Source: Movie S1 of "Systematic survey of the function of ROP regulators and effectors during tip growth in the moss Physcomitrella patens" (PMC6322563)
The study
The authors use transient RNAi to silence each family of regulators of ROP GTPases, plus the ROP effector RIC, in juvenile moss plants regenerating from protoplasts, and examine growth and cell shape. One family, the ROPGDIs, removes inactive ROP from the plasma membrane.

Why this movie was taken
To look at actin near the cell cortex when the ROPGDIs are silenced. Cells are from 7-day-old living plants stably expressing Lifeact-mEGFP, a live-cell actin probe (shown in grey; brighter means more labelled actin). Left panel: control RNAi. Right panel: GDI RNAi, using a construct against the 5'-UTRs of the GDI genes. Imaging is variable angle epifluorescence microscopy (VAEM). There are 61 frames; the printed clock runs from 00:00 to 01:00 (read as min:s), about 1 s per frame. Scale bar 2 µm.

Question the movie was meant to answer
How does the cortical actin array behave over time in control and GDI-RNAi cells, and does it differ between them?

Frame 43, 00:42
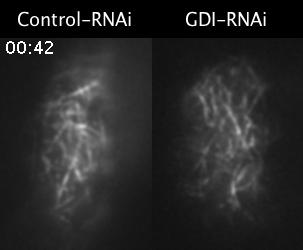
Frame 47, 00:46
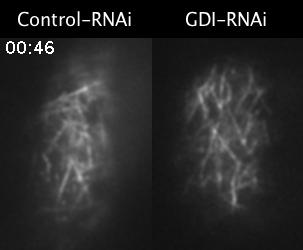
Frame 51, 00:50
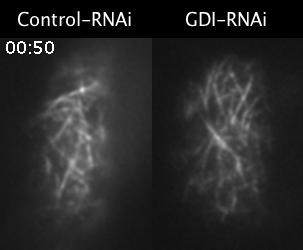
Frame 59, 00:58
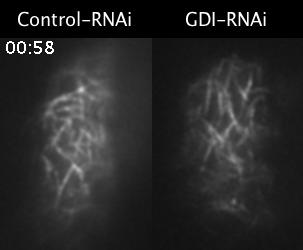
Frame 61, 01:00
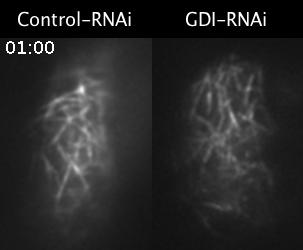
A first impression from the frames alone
A fixed actin node without GDI outlives the bundle, fan, zigzag and star built on it. Seen in frames: from about 00:48 to 01:00 a crossing stays at nearly the same place. It is a bright node (frames 49-50), then lies on a thick straight bundle (51-52), a convergence of fine strands (54-55), a zigzag corner (57-59) and the centre of a star (61). A thin side arm pointing toward the far end and one flank recurs beside it in most of these frames, perhaps from 00:44. The notes describe bundles rebuilt at one site; the stable element looks like a point whose arms are exchanged. Inference: silencing GDI may shorten the life of strands while leaving discrete cortical anchoring, crosslinking or nucleation points, so persistence should be scored separately for nodes and strands.

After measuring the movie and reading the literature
Lasting actin spot needs no special anchor
In one moss cell with GDI silenced, an actin crossing stays in place for about 17 seconds, but scrambled versions of the movie with the same overall actin turnover give as many long-lasting spots with changing strands, so no fixed anchor, and no sparing of nodes by GDI loss, is shown.

The limits come first. There is one GDI-RNAi cell, one control cell, no independent movie and no membrane or formin marker, so no cause can be tested, and the tests that can be run do not support a special node.

What is seen is real. An actin crossing emerges at about frame 44 in the GDI-RNAi cell and stays to frame 61, wandering only 0.1-0.2 um. A junction lies there in 16 of 17 frames against 24% for an average point. Drift does not explain it. The strands around it are similar through frame 53 and partly exchanged afterwards. The final star is a dim patch in one frame.

The contrast with the bundle is weaker than described. The upper-left diagonal arm scores well above most random lines in 16 of 16 frames, though it dims at frames 53-55. The other two arms do not stand out from random lines, so part of the exchange is genuine.

Does such a spot need an anchor? I scrambled the movie so that it kept its overall pattern of turnover in space and time but could contain no nodes. The scrambled GDI cell gave as many long-lasting spots as the real one (median 15, range 9-17, against 14 observed), and as large a share had changed surroundings. A spot that outlasts some of its arms is thus expected from a fast mesh. The scrambled movies have more spots per frame and no true filaments, so the match is not perfect.

Does losing GDI spare nodes? The strongest evidence for it is that 8 of 14 long-lasting spots in the GDI cell had changed arms after 10 s, against 1 of 18 in control. Scrambling gives a contrast in the same direction, so general turnover may suffice. Against it, junctions in the GDI cell keep a strand no longer than equally bright strand points (difference at 5 s -0.003, interval -0.042 to 0.042), and junctions are themselves less durable than in control (0.31 v 0.53 remain at 8 s). The control cell has the longest-lived spots, one with its arms replaced.

The simplest account is a crossing of strands lasting about as long as plant filaments usually do, 15-20 s on average in Arabidopsis, where new filaments also branch from old ones. One anchored node remains possible.

Fig. 4A prints this cell, apparently at frames 41, 51 and 61, without comment on the crossing; Fig. 4B is whole-image correlation. Fig. 3 and the supplement add nothing on actin nodes, and movie S2 averages the same cells.

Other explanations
1. A discrete anchor, crosslinker or nucleation patch holds this node: about 17%. For: small wander, later arm exchange, radial arms at f61, site occupancy in the top 0.7%. Against: surrogates give equally many long tracks; the site arises and fades within the minute; no marker. Not excluded.
2. The first reader's claim that GDI silencing shortens strands but spares nodes: about 6%. For: 8 of 14 GDI long tracks against 1 of 18 control have changed arms; brightness-matched junctions are at less of a disadvantage in GDI (+0.018 at 8 s, interval spans zero) than in control (-0.076, -0.109 to -0.039) at the middle threshold. Against: junction retention at 8 s also falls, 0.31 (0.30-0.33) v 0.53 (0.50-0.55) in control; at the strict threshold the junction difference is similar in the two cells (-0.053 v -0.070); no node advantage over surrogates. Strand shortening alone agrees with the paper.
3. Drift, a spliced file or chance alignment of independent frames: about 2%. Against: drift of at most 0.6 px, rigid-shift null, no zero-difference frame pair.

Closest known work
Nearest: PMC13280191 (passages opened), Arabidopsis cortical array by VAEM: single filaments live 15-20 s on average, new ones arise de novo or as side branches on existing filaments or bundles. Same: arms added at a site on a bundle within this time. Left as new: only that a crossing of similar duration is visible in one moss GDI-RNAi cell.
PMC6322563 (source, passages opened): same cell; faster whole-array decorrelation; nodes not scored.
PMC3817587 (review, passages opened): AtFH1 anchors cortical actin to the wall with restricted mobility; moss For2A at PtdIns(3,5)P2-rich membrane sites. A candidate anchor, not shown here.
PMC12127668 (review, passages opened): NET/VAP27 membrane-actin links in seed plants; no node lifetimes in the passages read.
PMC5316839 (passages opened): cortical actin stars and asters in HeLa cells, Arp2/3-driven; Arp2/3 dwell about 20 s. Same form, animal cells.
PMC5708734 (passages opened): cortical actin clusters in fibroblasts, super-resolution.
Burkart et al. 2015 and Vidali et al. 2010, cited by the source, were not opened.

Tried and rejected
Strand-convergence map: the node is often in the top few percent but never the frame's best point. Arm counting on a small ring: too noisy. Frame-shuffle null: fixed cell regions re-create long tracks in both cells. Rigid-shift null: exceeded, but too weak because it removes all temporal correlation; replaced by spectrum-matched surrogates. The first side-arm angle window missed the arm. One script failed on a library argument, rerun as a check. My first draft gave the peak rank as 10 of 14 frames (correct: 11) and treated the side arm as lasting; the line null does not support the latter. Not possible here: more cells, a membrane, formin or crosslinker marker, an independent movie.

